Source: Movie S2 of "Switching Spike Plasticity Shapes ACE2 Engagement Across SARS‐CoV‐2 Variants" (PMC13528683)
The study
The authors use high-speed atomic force microscopy (AFM) to film purified spike trimers from the ancestral virus and nine variants, and single-molecule force spectroscopy to measure their binding to the receptor ACE2. The spikes are recombinant ectodomains made in human HEK293-6E cells, stabilised in the prefusion state by six prolines, with the furin site removed.

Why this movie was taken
It is one of twelve raw recordings, apparently one per spike preparation. By file order it is probably the ancestral Wuhan-1 spike, slower-eluting size-exclusion fraction (peak 2), but no label confirms this. The spike lies on mica in buffer at about 22°C, without ACE2. The analysed spikes had the stalk facing up and their three receptor-binding domains (RBDs) touching the mica. Colour shows AFM height, presumably brighter for higher. Coloured dots appear in the first frame but not the last; they are probably manual tracking marks for the three RBD tips and spike centre. Stated imaging: 159.6 ms per frame, 80 × 80 nm field, 100 × 100 pixels. Many frames in the file are duplicates, so file frame number may not give real time. Scale bar length is not printed.

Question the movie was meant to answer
How do the RBDs of a single spike move over time, and how far from its centre do they reach?

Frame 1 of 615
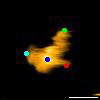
A single SARS-CoV-2 spike ectodomain lies on mica, probably stalk-up with its receptor-binding domains (RBDs) against the surface. Each of its three protomers has an S1 part, carrying the RBD and N-terminal domain, and an S2 part that forms the central fusion machinery. From structural work, each RBD hinges between a "down" state, packed over S2, and an "up" state that exposes the ACE2-binding site. The six prolines and missing furin site should keep S2 prefusion and S1 attached, so any motion here is thermal, without receptor, and shaped by mica and the scanning tip. The experiment asks how far and how freely the RBDs swing.

This trimer starts splayed and asymmetric. The central mark sits near its highest region, as expected if S2 and the stalk rise there. One marked arm reaches about one and a half times as far as the other two, perhaps over 25 nm if the view spans 80 nm. That is long for a simple RBD hinge, so more of S1 may have swung out, with tip broadening adding width. The arm's ragged, line-to-line edges suggest it shifts during scanning. An unmarked lobe beside the centre could be an N-terminal domain. One frame cannot show whether this pose is stable.

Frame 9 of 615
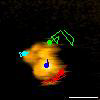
The spike's splayed pose was transient: without receptor, its longest arm has folded back toward the body, leaving a more compact trimer. That tip's reach falls from about 27 to 19 nm from the marked centre, assuming an 80 nm view, and its track doubles back several times, more like thermal wandering around a flexible joint than a one-way hinge closure. So large a change probably involves more of S1 than the RBD alone.

The three arms move differently. One tip stays nearly in place while the centre shifts about 5 nm, as if mica pins that RBD while the body leans or slides; drift alone would carry all the parts together. The third tip sweeps around the body and partly returns, its streaked edge suggesting motion within a scan. The unmarked lobe persists. The retracted arm now merges with neighbouring mass, so its RBD assignment is less certain, and tip forces could contribute. The tracks record more positions than file frames, so speeds cannot be read from frame numbers.

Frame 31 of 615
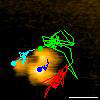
The spike's longest arm repeatedly extends and refolds, supporting thermal wandering around a flexible joint rather than a settled compact state. Its tip first reaches back out to about 28 nm from the centre (80 nm view), then withdraws and is marked on the far flank beside a second tip while the body looks rounded. It reappears on its original side and ends folded in at about 17 nm. So wide a sweep probably needs much of S1 to swing, but where the two tracks converge the arms' identities could be confused.

The second tip briefly stretches to about 24 nm as broken streaks, suggesting motion faster than a scan, then retracts. The arm I called pinned has now moved: it swings toward its neighbour, returns and ends about 12 nm from its earlier position. The centre shifts only about 6 nm in roughly the same direction, so its mica contact was at most temporary. Sliding or drift explains part of this, and tip forces could contribute.

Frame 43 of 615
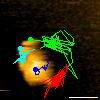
The spike's longest arm unfolds again and now mostly pivots at long reach. From its folded pose, about 16 nm from the centre, it extends to about 26–29 nm (80 nm view) on its usual side. It then swings toward the pinned arm, back, and across again, ending near 24 nm. At one point its end forms a knob on a faint neck, as if an S1 domain hangs on a flexible linker, although a jump during the scan could look the same.

The pinned arm's 12 nm excursion was brief: it returned to its old spot and stayed for most of the interval, so that spot is probably a preferred mica contact, and my "at most temporary" undersold it. It finally shifts toward the long arm. The two arms close in from opposite sides, which rigid rotation of the trimer cannot explain, though their identities are less certain there. The second arm briefly lengthens, but its last position is hidden by its track. Tip forces remain possible.

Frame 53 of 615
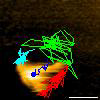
The spike's longest arm leaves its close approach to the pinned arm and swings around to the opposite flank, so the pairing of those two was brief. It returns to its usual side about 22 nm from the centre (80 nm view), then pivots roughly 50° toward the second arm and stretches to about 26 nm. Next it appears as a streak cut off from the body by a dark gap, with more mass still on the new side. Probably the S1 domains moved during one scan, rather than detached. It ends near 29 nm on the new flank.

Meanwhile the pinned arm settles back near its old spot while the centre shifts about 4 nm, again suggesting a preferred mica contact around which the body leans or slides. The second arm lengthens to about 19 nm, mostly as streaks, in a direction it seldom took before. The long arm now ends where the second arm's track once reached, so the two could be swapped, and tip forces remain possible.

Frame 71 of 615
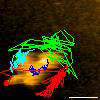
The trimer now rearranges as a whole rather than swinging one arm. First the long arm returns from the new flank to its usual side, about 22 nm from the centre (80 nm view), as a lobe nearly cut off by a dark gap, which again fits an S1 domain on a flexible linker. It then leans across the crown to the pinned arm's side and ends there as streaks, so that brief pairing recurs. The body stretches, and the pinned arm creeps outward by roughly 10–13 nm, so its preferred mica contact can give way.

The height pattern changes next: a second peak appears, and the highest point ends about 12 nm from the marked centre. Probably the spike tilts or rolls on the mica, or S1 mass rises beside S2, so that mark may no longer follow the S2 axis. Meanwhile the second arm's track jumps across the body to the opposite flank, ending about 24 nm out beyond the pinned arm. Real passage over or under the trimer is possible, but a roll or swapped arm identities is likelier, so this jump should not count as RBD reach. Tip forces could contribute.

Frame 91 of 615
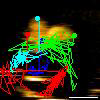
The trimer keeps folding and extending its arms, then shifts as a whole. The second arm stays on the flank its track jumped to, so that was no momentary marking slip, though a roll or swapped identities remain likely. It stretches into a narrow, knob-like lobe roughly 25 nm from the centre (80 nm view), then folds against a compact body, again suggesting S1 on a flexible linker. The pinned arm first flicks about 14 nm toward the crown and returns to its old patch for several scans. Only later does it leave by about 14–17 nm and stay near the new place until the shift, so that mica contact was one it could release and regain. The long arm then extends about 30 nm the opposite way.

Finally all three tips and the centre move in the same direction, most by 25–30 nm. New tall material appears only in the strip such a shift would bring into view, so the scan field probably moved, though sliding or a tip push is possible. Only distances from the centre can inform RBD reach here; the long arm ends near 26 nm.

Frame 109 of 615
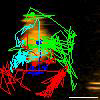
The second arm returns to the side it occupied before its track crossed the body, about 20 nm from the centre (80 nm view). A real lobe of mass fills in there, so this is more than a marking change. Through-body motion is still unproven; a roll or swapped identities fits at least as well.

The long arm then leaves its flank, which empties, and swings roughly 90° past the pinned arm's last flank. It stretches to about 29 nm as a knob on a narrow neck, then breaks into streaks while its track jumps side to side, ending near 23 nm. Probably S1 hangs on a flexible linker and moves faster than one scan. The pinned arm turns the same way and then folds in, but the second arm does not follow, so rigid rotation alone cannot explain it. Swapped labels or tip drag could.

The centre stays within about 3 nm, so the whole-spike shift has ended. Some of the tall material soon cleared, but another patch stays at the newly exposed edge, probably a neighbouring particle that was outside the view before. That keeps a field shift the likelier reading.

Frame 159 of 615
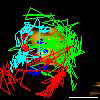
The long arm swings back to its usual side and explores it widely, so its excursion past the pinned arm was reversible, as expected for S1 on a flexible tether. The mass it had drawn out there clears, a broad lobe spreads the other way, and the tip then reaches about 33 nm from the marked centre (80 nm view), the longest extension so far. That far exceeds what an RBD hinge alone should allow, so much of S1 probably swings out, with tip broadening or dragging adding length. A partly separated lobe next appears lower on that side before the spike becomes compact again.

The pinned arm does not stay on its flank. It travels over the crown by about 20 nm toward the long arm's side, with a lobe of mass moving under its mark, and then goes back. The long arm later stretches over the crown too, to about 28 nm, so the two visit overlapping ground. The second arm's track visits the pinned arm's flank, then crosses to the long arm's side, so its identity is again doubtful. The centre mark finally shifts about 8 nm and lies near the tallest region, suggesting that the body tilted or slid, or that the mark was re-placed on the S2 peak. That reassignment would change measured reach without any RBD motion.

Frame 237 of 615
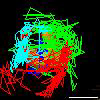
The trimer settles into a confined but still mobile regime: each arm revisits its own sector, as expected if each RBD stays tethered to its own protomer. New tracks mostly fill ground already covered, with the pinned arm on one flank, the long arm opposite and around the crown, and the second arm thickening a patch beneath the long arm. None clearly exceeds the earlier 33 nm reach, so that stretch was a rare extreme.

Between the pinned and long arms, protein comes and goes at two spots roughly 12 nm apart (80 nm view). The spot nearer the long arm is filled more often. At times only one is occupied, at times both or neither, and one does not reliably empty as the other fills. S1 domains visiting two favoured places therefore seem likelier than a strict two-state switch of one arm, and the tracks hide which arm is which. The lower body stays occupied, which argues against the whole spike sliding, though rocking or tip drag could contribute.

The centre wanders only several nanometres. Tall material appears briefly away from the body, probably a loosely adsorbed neighbour, and should not count as arm reach.

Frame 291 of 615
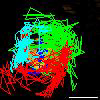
The trimer's second arm now breaks out of the patch beneath the long arm and repeatedly visits the flank below the pinned arm, so my "each arm revisits its own sector" at frame 237 was too strong. Low mass comes and goes on that flank, and the arm's track fills in there, then adds long strokes around the lower edge, up to about 23 nm from the centre (80 nm view). An S1 domain on a flexible tether could probably make such trips, but because the strokes join opposite sides, the marked tip may sometimes switch between two lobes.

The pinned and long arms mostly retrace their own ground, so neither extends its range. The body's tallest mass ends roughly 10 nm lower, toward that newly visited side, with a few centre marks following. Probably the spike leans, or S1 mass rises beside S2; tip drag remains possible. The lobe between the pinned and long arms keeps changing place, which supports recurrent poses, though not strictly two. Brief streaks away from the body are probably loosely bound material.

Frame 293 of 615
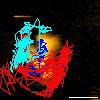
The spike shows no clear new motion. The long arm's marks have been removed, uncovering the protein beneath. That protein is a compact, tall lobe joined to the body, reaching only about 15 nm from the nearby centre marks (80 nm view), with its outer edge blurred along the scan lines. The surrounding crown and flank, covered by the track a moment ago, are now empty mica. The long arm is therefore probably folded in, and its filled track recorded places visited over time rather than the width of S1 at any moment. The blur could be a mobile S1 domain or the tip trailing off a tall edge.

The track had also hidden the upper body. Near-maximal height now appears beside newly exposed centre marks there, so my frame 291 inference that the tallest mass lay lower and the spike leaned was probably partly a masking effect. The centre marks span over 25 nm in all, but that includes the earlier whole-spike shift, so absolute tip positions overstate RBD reach.

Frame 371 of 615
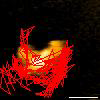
The trimer's long arm swings back and forth between two orientations, outward over the second arm's main flank and upright at the crown. It makes the exchange about seven times, and each pose is seen repeatedly: reach is about 23–24 nm from the upper body when outward and 17–21 nm when upright (80 nm view). The tip shifts by about 11 nm, close to the spacing of the two spots I described at frame 237. A jointed S1 with two preferred orientations is therefore likely. Late in the interval the arm folds away so that the crown is flat for several scans, then reappears as a round knob on a narrow neck before leaning outward again, so the cycle also has a folded state. The streaks suggest motion within a scan or tip drag.

Removing the pinned arm's marks uncovers a rounded lobe on its flank, which stays almost in place while the long arm swings. This favours independent arm motion over the whole spike sliding. The second arm's hidden strokes cross that same flank, strengthening the doubt about its identity; its one clear new stroke points to its usual side.

The centre marks are then removed too, and the tallest protein lies in the lower-middle body with a ridge toward the long arm. The lean I attributed partly to masking at frame 293 therefore remains possible.

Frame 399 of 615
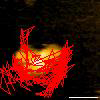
The trimer's flexible S1 mass keeps cycling between recurrent poses. The long arm flicks upright once more, then unfolds outward to roughly 28 nm from the mid-body (80 nm view), with a tall knot at its base as if an S1 domain rises there at an elbow. It then folds against the body, and a blurred lobe appears about 17 nm away at the crown beside the pinned arm, while the long arm's flank flattens. That lobe fades, leaving a concave edge with neither side extended, before low, streaked mass returns on the long arm's side. This supports a hinge-like, reversible motion with a folded or hidden intermediate, but two different S1 domains extending in turn would look similar, and tip drag could add to the streaks.

The pinned arm's lobe shifts slightly but stays on its flank, arguing against the whole spike sliding. The mid-body remains tall throughout. Its bright pattern keeps one shape only because the track lines fence it in: the protein between the lines rises and falls from scan to scan. The lean inferred at frame 371 is therefore still possible.

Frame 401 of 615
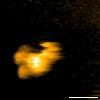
The spike's three-sided architecture is now visible because the last track is gone. Its tallest mass remains in the mid-body, where it had already shown through gaps in the track. It is probably S2 and the upward-facing stalk, with S1 lobes splayed around it.

The long arm is the clearest new motion. Its low, streaked mass becomes a taller lobe reaching about 22–24 nm from the peak (80 nm view), separated from the crown by a deeper notch. Its ragged line-to-line edge suggests S1 motion within a scan or tip drag.

The second arm's usual flank is mostly empty beyond about 13 nm. Instead, a separate lobe about 17 nm out lies just below the pinned arm. This supports real visits there by the second arm, as inferred at frame 291, although it could be an N-terminal domain.

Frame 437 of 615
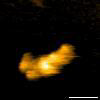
The spike's long arm goes through another bend-and-extend cycle. It draws in as a broad, upright lobe, reaching about 18 nm from the mid-body peak (80 nm view), then leans outward and straightens into a narrow, knobbed arm of about 27–28 nm. A second height peak at its base again suggests an elbow within S1. Streaks during the change fit motion within a scan, or tip drag.

The pinned arm turns independently: after one ragged, streaked scan it settles about 5–7 nm from its earlier spot while the body peak barely moves. Finally all parts shift about 7–10 nm together toward the long arm's side with little change of shape. Faint material away from the spike seems to shift likewise, so drift or a field shift is likelier than sliding, and this adds no RBD reach.

The lobe below the pinned arm is present in most scans, though it thins to streaks at times and once swings beneath the body, emptying its usual place before it returns. It looks more like a resident but mobile domain, either the second arm's S1 or an N-terminal domain, than the brief visits I favoured at frame 401.

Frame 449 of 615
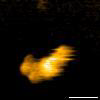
The spike's outer S1 domains are briefly disturbed together, then return close to their earlier layout while the mid-body peak stays nearly in place. The long arm's straight end breaks into streaks and hooks back toward the crown, the pinned arm loses its upright part and points outward, and the lobe below it fragments and swings about 9 nm (80 nm view) toward the body's underside. All three then recover, as expected for tethered domains with preferred poses. Because they were disturbed in the same scan, a tip push is a serious alternative to coincident thermal motion.

The lobe below the pinned arm is therefore resident but mobile, refining my frame 437 reading; its identity remains open. As the long arm straightens, a second peak sharpens about 8 nm from the body peak, then blends into a ridge, which again suggests an S1 elbow that rises and sinks. The arm ends ragged, about 24 nm out, within its known range. The final shift of 2–3 nm is shared by faint material elsewhere and is probably drift.

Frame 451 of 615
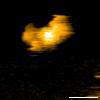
The spike keeps its architecture while everything moves together, so this is almost certainly a displacement of the scan field rather than S1 motion. The mid-body peak, the pinned arm and the resident lobe below it all shift about 24–25 nm (80 nm view) in one direction, with their spacing and orientation nearly unchanged. Faint material ahead of the spike leaves the view and new material enters behind it, as a field shift predicts; a slide or tip push would more likely have rotated or deformed such flexible arms. None of this displacement counts as RBD reach.

Relative to the body peak, the long arm changes most. It draws in from about 24 to 20 nm and becomes a broader, more upright lobe, probably another partial bend in its known cycle. The separate height peak at its base is lost into a ridge, again consistent with a mobile S1 elbow. Fresh streaks under the resident lobe suggest motion within the scan, or tip drag.

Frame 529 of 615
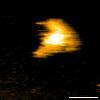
The spike spreads, gathers and spreads again before a sudden rearrangement, so its S1 parts can change layout repeatedly without ACE2. The long arm straightens into a knob on a narrow neck while a second knob extends from the underside, about 45 nm apart (80 nm view). The particle is no longer than its straight-armed pose at frame 437; what is new is extension at both ends. The central peak fades and the elbow becomes tallest, so the body probably flattens or tilts. The spike then closes into a rounded body only about 31 nm across, and a narrow crown arm soon pushes out again to about 27 nm. In bulk samples, spike ectodomains interconvert between compact and loosely associated trimers [PMC10543594]. This may be similar, but tip loading could also splay the protein.

The pinned arm's lobe thins to a finger, frays, and rounds up again, so its form is reversible. The last change is abrupt: that lobe disappears, protein fills the opposite flank, a point forms underneath, and the central peak becomes tall. With that landmark gone, arm identities no longer carry over, and the lobe I called resident at frame 437 is not permanent. The tall peak suggests S1 packed over or beside S2, or a rolled spike; ragged edges leave tip drag possible.

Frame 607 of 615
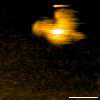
The spike reopens from its compact pose into a three-armed layout, so that gathered state was only transient. Its tall peak persists through several streaked scans, then lowers as a rounded lobe appears on the flank that had emptied and a thin finger reaches about 30 nm across the opposite flank (80 nm view). The finger gives way to a broader lobe while an arm rises at the crown, ending in a knob about 24–28 nm out. These are probably the three S1 parts spreading around S2, though their earlier identities cannot be recovered.

The arms differ in mobility. The rounded lobe keeps a smooth outline, probably held by mica, then pivots about 9 nm toward the crown while the body peak barely moves. The crown arm repeatedly breaks into streaks, suggesting motion within a scan or tip drag. The third arm, opposite the rounded lobe, points outward, then gives way to a lobe beneath the body about 17–18 nm out, and finally reappears as a pointed arm on its first side. It probably swung underneath and back.

The peak later regains height with the arms still extended. Spreading therefore need not flatten the body, as I suggested at frame 529; tilt or S1 rising over S2 may contribute.

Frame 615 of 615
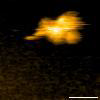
The spike stays splayed, but its arms trade steadiness. The rounded lobe I called "probably held by mica" at frame 607 first keeps a smooth outline, then thins into a streaked bar. It ends as a broken finger pivoted roughly 30° toward the underside, reaching about 25 nm from the body peak (80 nm view). Its mica contact was therefore probably temporary, and the S1 part now moves within a scan or is dragged by the tip. Opposite it, the pointed arm frays, then gathers into a smooth, rounded lobe, as if that domain has now settled on the surface.

The crown arm narrows upright, swings outward and draws in, while a second peak about 10 nm from the body peak appears, fades and returns. This again fits a flexible S1 elbow. The body peak moves only about 2 nm, so whole-spike sliding explains little.

The movie ends without a settled pose, with long reaches probably reflecting S1 motion and tip effects beyond an RBD hinge.

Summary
The spike is a trimer held together by S2, with three S1 parts, each carrying a receptor-binding domain (RBD), tethered around it. Without ACE2, thermal motion, mica contacts and tip forces move these parts. Frame timing in the file is uncertain, so events are placed by file frame. At frame 1 the trimer is splayed, with one long arm. Through frame 71 that arm folds, re-extends and pivots, while another stays mostly near one spot that later gives way. By frames 91 and 451 everything shifts together, probably because the scan field moved. The long arm makes its farthest excursion by frame 159. The arms then largely revisit familiar ground through frame 291, except the second arm, whose track crosses the body. Between frames 293 and 371 the long arm repeatedly swaps between upright and outward poses. With all tracks gone by frame 401, splayed lobes remain around a tall middle; a narrow arm straightens by frame 437. The trimer then spreads, gathers and spreads again, rearranges abruptly at 529, reopens by 607 and is still splayed and changing at 615. It never settles.

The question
Partly answered. The arms move independently and reversibly, folding, extending and pivoting rather than opening once (frames 1–159, 371–449). The long arm also changes between two orientations about seven times in frames 293–371. Its marked tip usually lies about 15–29 nm from the centre, with a rare 33 nm reach by frame 159; the others usually reach less. These values assume an 80 nm view. A sister recording's printed 25 nm bar fits an 80 nm view. This bar is slightly shorter in the view, so if it too means 25 nm, distances here grow by about 8%. Similar long reaches occur in that sister recording (median about 19–22 nm, up to 29–37 nm), so this spike is not an outlier. Earlier high-speed AFM of Wuhan-1 spikes reported RBDs 10–20 nm from the axis, already wider than cryo-EM structures show, without noticeable dragging by the tip [PMC9789309]. Reaches beyond that probably include other S1 parts and tip effects, so they are not pure RBD hinge motion. Arm identities become doubtful from frame 71 and are lost by 529. Uncertain frame timing prevents measuring speeds.

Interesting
1. A second height peak repeatedly rises and fades at the long arm's base, about 8–10 nm from the body peak (frames 437, 449, 615). S1 may bend at an elbow. Moderate confidence in the peak, low in its identity. Compare with AFM images simulated from structures, or label the N-terminal domain and RBD with different Fabs.

2. The trimer extends at both ends to about 45 nm, closes to about 31 nm, and reopens (frames 451–607). Protomers may separate reversibly and expose buried interfaces, as in the loosely associated trimers found in bulk [PMC10543594]. Low to moderate confidence, since tip loading or rolling could do this. Test with inter-protomer disulfides, interface antibodies, hydrogen–deuterium exchange and varied imaging force.

3. Steadiness passes between arms: the pinned arm leaves its spot, returns and leaves again by frame 91, and the rounded lobe frays by 615 as its opposite becomes smooth. Transient surface contacts may limit each S1's mobility. Moderate confidence. Test by changing salt, surface chemistry and scan direction across many spikes.

